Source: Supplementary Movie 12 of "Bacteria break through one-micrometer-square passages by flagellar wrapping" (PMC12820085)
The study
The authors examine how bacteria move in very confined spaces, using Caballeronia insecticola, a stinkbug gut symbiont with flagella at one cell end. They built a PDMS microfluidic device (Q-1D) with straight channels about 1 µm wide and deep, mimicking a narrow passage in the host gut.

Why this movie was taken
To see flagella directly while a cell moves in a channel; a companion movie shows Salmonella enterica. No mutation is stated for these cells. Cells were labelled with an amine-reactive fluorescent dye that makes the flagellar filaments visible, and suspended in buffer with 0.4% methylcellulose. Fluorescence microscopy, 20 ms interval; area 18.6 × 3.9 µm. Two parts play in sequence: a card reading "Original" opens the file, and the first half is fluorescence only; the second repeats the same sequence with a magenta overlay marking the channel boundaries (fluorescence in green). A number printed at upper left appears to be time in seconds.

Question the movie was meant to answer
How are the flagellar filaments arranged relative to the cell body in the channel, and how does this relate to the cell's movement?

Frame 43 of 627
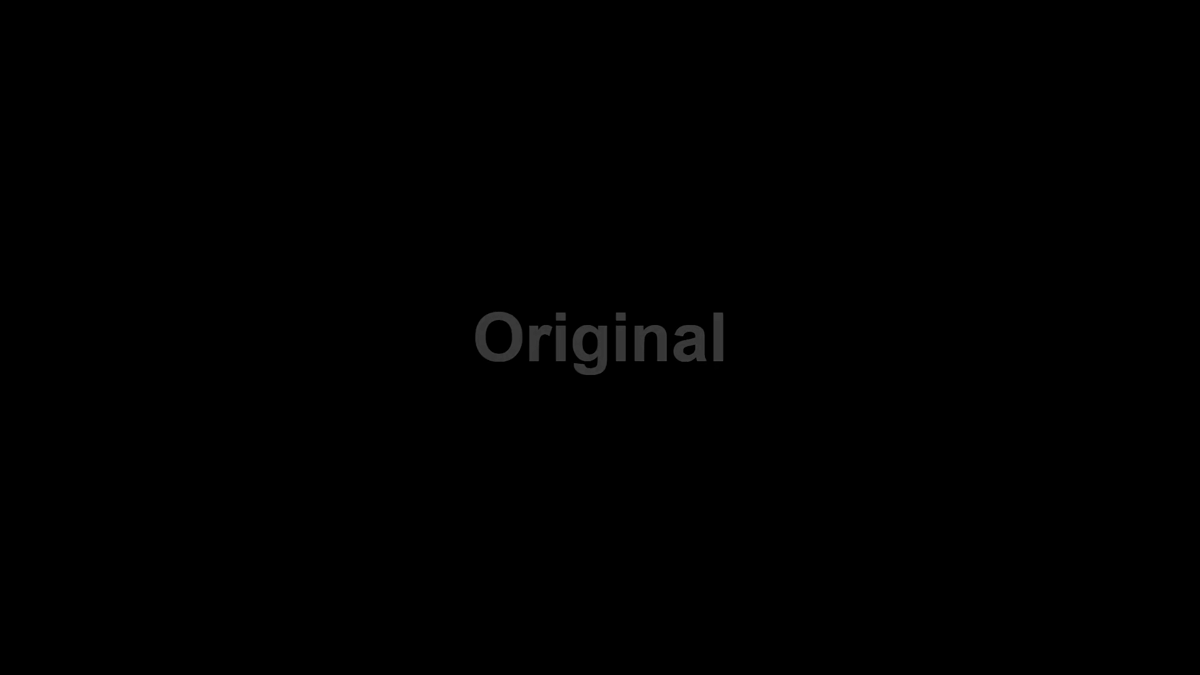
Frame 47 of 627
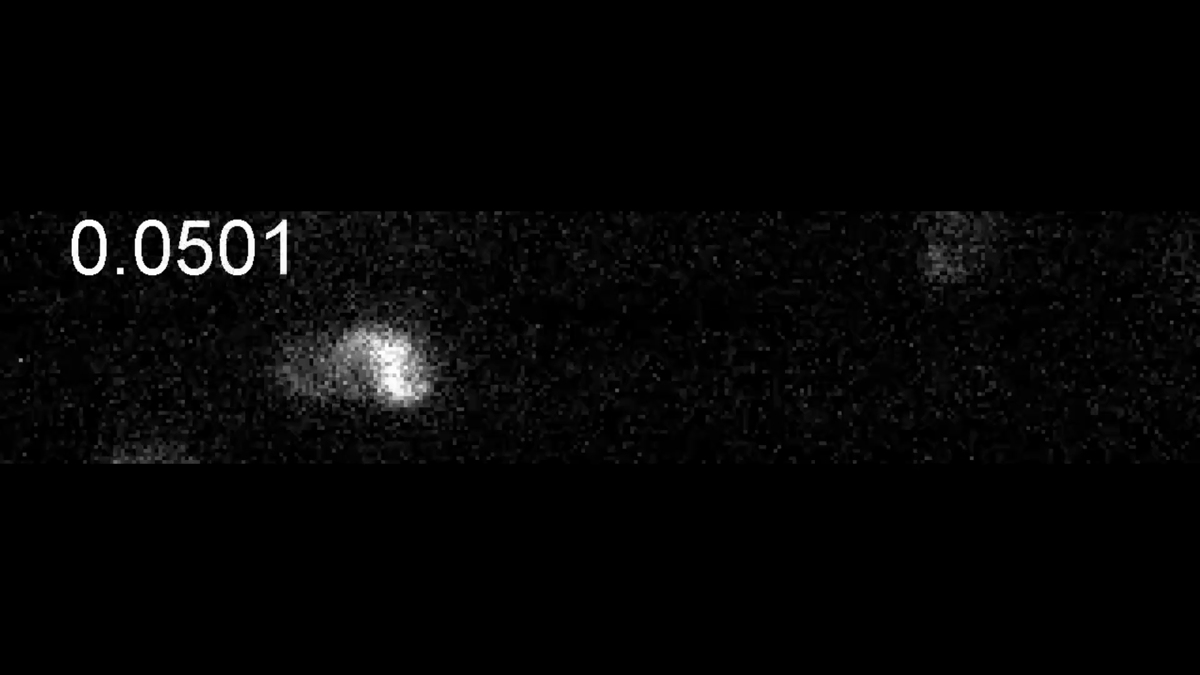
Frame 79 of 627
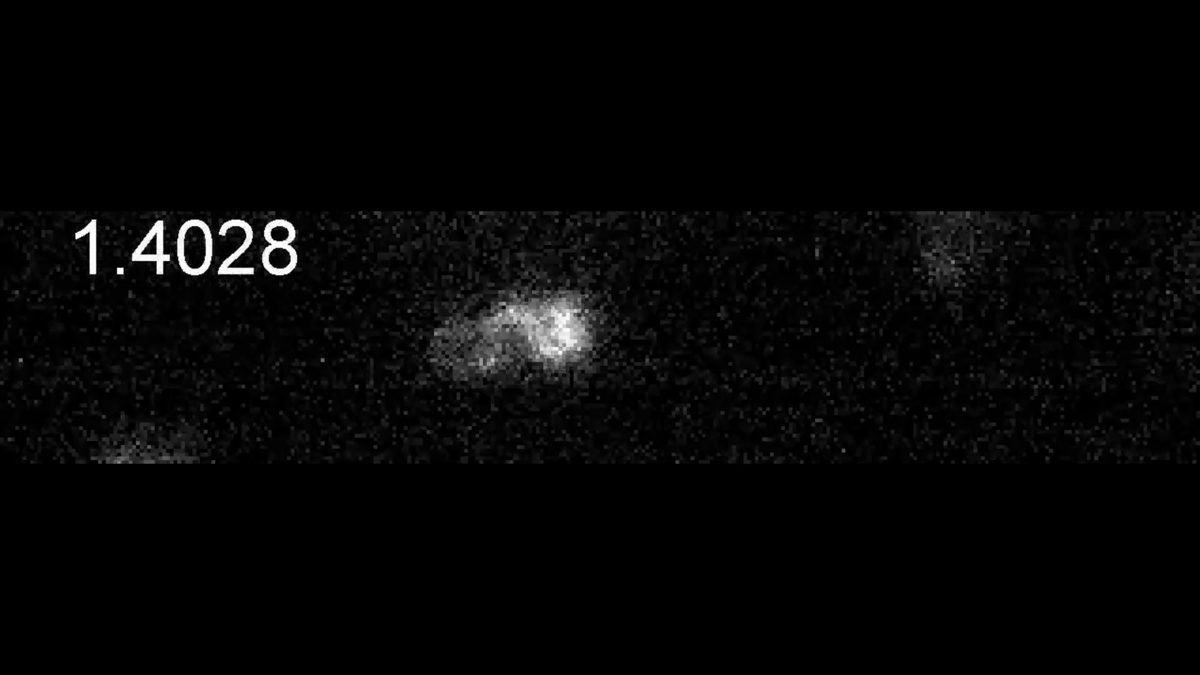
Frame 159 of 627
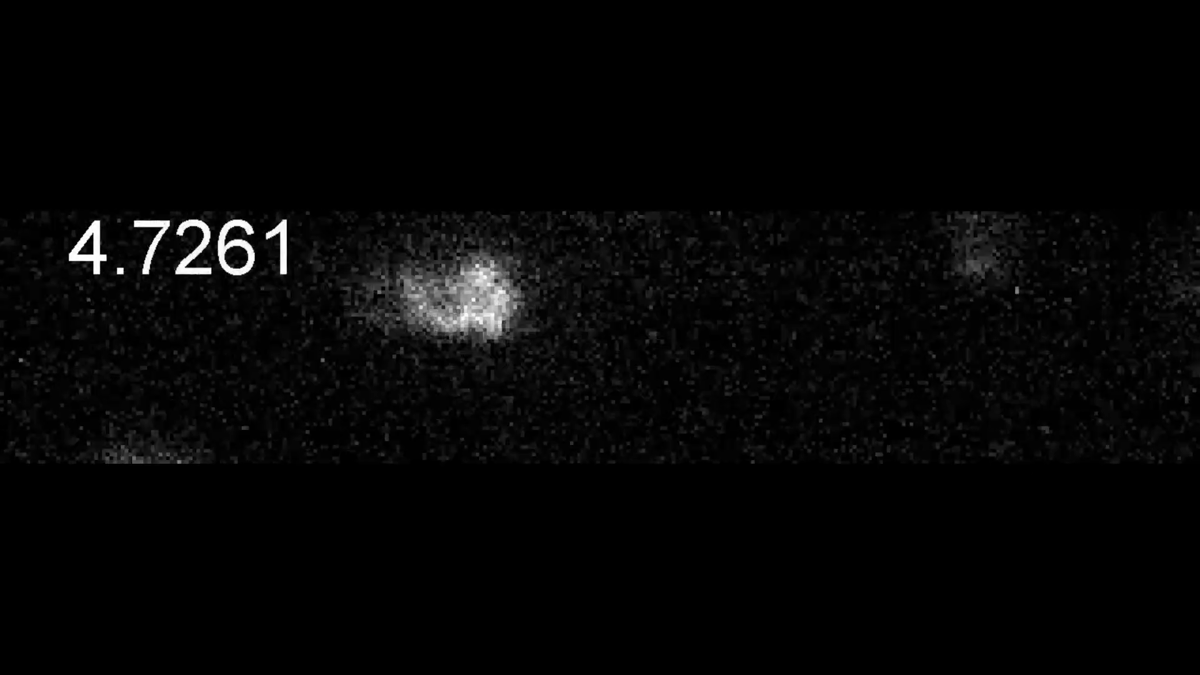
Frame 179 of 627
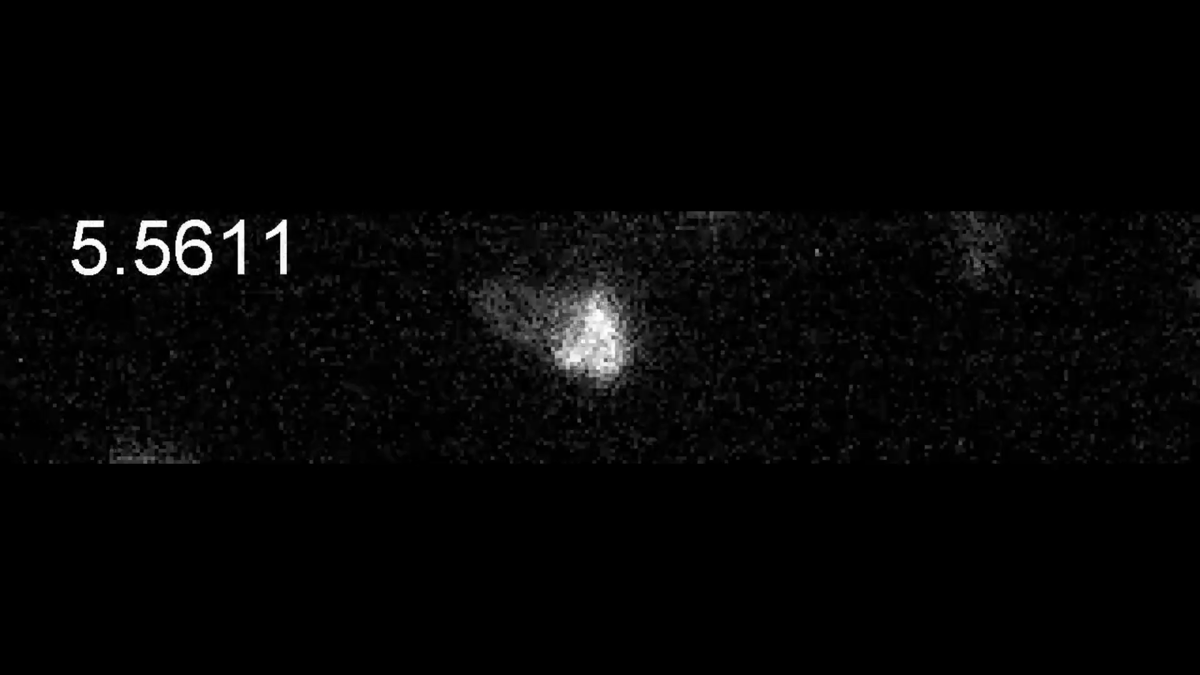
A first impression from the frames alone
Flagellar filaments reach more than 1 µm beyond the marked channel wall while the body stays inside. Seen: the distal bundle crosses the marked wall edge and extends well into the wall region, and it is sharp enough at 3.31 and 3.41 s that blur alone does not explain it. The body keeps to the lane in the same frames, and by 3.8 s the bundle is back inside. Inference: filaments about 20 nm thick (established for flagella generally) may slip into a thin gap or defect under or beside the PDMS that excludes the body. The channel would then confine the body but not fully confine the propeller, which affects how speeds in it are interpreted. A host passage with crevices might be sampled in the same way.

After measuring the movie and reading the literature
Flagella slip under a channel's wall
Once, in one bacterium backing up in a micrometre-scale rubber channel, the free flagellar bundle reached about 1 µm past the marked side wall as the body stayed inside, most likely through a thin leak of the kind the authors already acknowledge.

First, what could not be tested: nobody imaged a cross-section or added dye, and the magenta walls cannot be checked independently against the fluorescence. The cause is therefore inferred.

What is seen is one event in one cell. As the C. insecticola cell backs up unwrapped, the outer bundle swings across the lower marked wall for about half a second. Its brightest line lies 0.4-1.2 µm beyond the edge in frames 115-127 and is back at 0.03 µm by frame 129. It reaches the cropped picture edge, so it may extend further. It is about as sharp over the wall as in the lane (0.29 µm in both at frame 125), so it is not blur. The body stays in the lane.

Several measurements reduce the claim. The lane is about 1.55 µm wide and its lower edge is soft. The wrapped cell itself crosses that edge by 0.2-0.4 µm at other times. The conservative excess is about 0.8 µm. No comparable excursion occurs at the upper wall.

Other movies are divided. In Movie S11 one Salmonella cell sends filaments across a wall about 1 µm wide into the next lane at 2 of 2 reversals, while its body stays in the lane. In Movie S10 a mostly wrapped C. insecticola cell shows at most 0.12 µm. In Movie S13 an unwrapped delta-cheA bundle never passes its edge in 264 frames. That makes 1 of 3 C. insecticola cells: being unwrapped is not sufficient, and leakage depends on place, device or movement.

The likeliest reading is a thin gap under PDMS placed over a drop on glass. A defect at the adjacent dark patch may contribute; one event cannot tell. A wider lane than drawn explains only part.

The source paper already offers this explanation. For Salmonella it speculates about nanoscale gaps and 'partial protrusion of the flagellar filaments', as a limitation. A reviewer raised the matter, and the overlays on S11 and S12 were the response. The figures opened show filaments inside the lanes and none plots protrusion.

What remains new is small: a measured single case in C. insecticola that the text does not mention. Consequences for speed, and the suggested sampling of crevices in a host, are untested. The nearest other paper opened, on E. coli in bonded tunnels, reports no such leak in the passages read.

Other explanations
1. Local defect at the dark patch (x about 650-740), not a general gap: about 0.35 as a contributor (overlaps with the main explanation). For: frames 119-125 enter beside it. Against: the tip at x = 765-798 in frames 125-127 lies right of it. One event cannot test clustering.
2. Lane locally wider than drawn, or overlay offset: explains about 0.2-0.4 µm; as the full explanation 0.08. The magenta registration was not independently tested.
3. PDMS clearly lifted, more than a nanoscale gap: 0.1. The reviewer suspected ample space in S11; the body staying in its lane argues against a body-sized lift; height is unmeasured.
4. Out-of-focus glow: 0.02 (ridge width).
5. Detached filament or second cell: 0.01; the bundle is continuous with the body.

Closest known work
PMC12820085 (source, opened): the nearest. Same device, same explanation, given as speculation for Salmonella. Left over: a measured single case in C. insecticola in Movie S12.
PMC7214458 (opened in passages): E. coli in bonded, size-checked SU-8 tunnels down to about 1.4 µm; same confinement question; the passages read do not report filament leakage.
PMC5711944 (not opened, abstract opening only): pushing, pulling and wrapping polar bundle in Pseudomonas putida, without channels.
Six searches of titles and abstracts gave no report of filaments entering a gap that excludes the body; this is weak evidence of absence.

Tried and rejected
Threshold extent: rejected as a measure, because body glow crosses the upper edge by up to 0.98 µm. Stage drift from debris: contaminated by the cell, unusable. Overlay shift between halves: none, but this does not test the magenta. S13 wild-type clip: wall detection failed (0.45 µm lane), so its excursion values were discarded. S13 delta-cheA: fitted lane of 1.75 µm is loose; the ridge stays at least 0.38 µm inside it, and a row profile in a check suggests about 1.4 µm, still leaving it inside by roughly 0.2 µm (my estimate). Clustering at dark patches: one event, untestable.

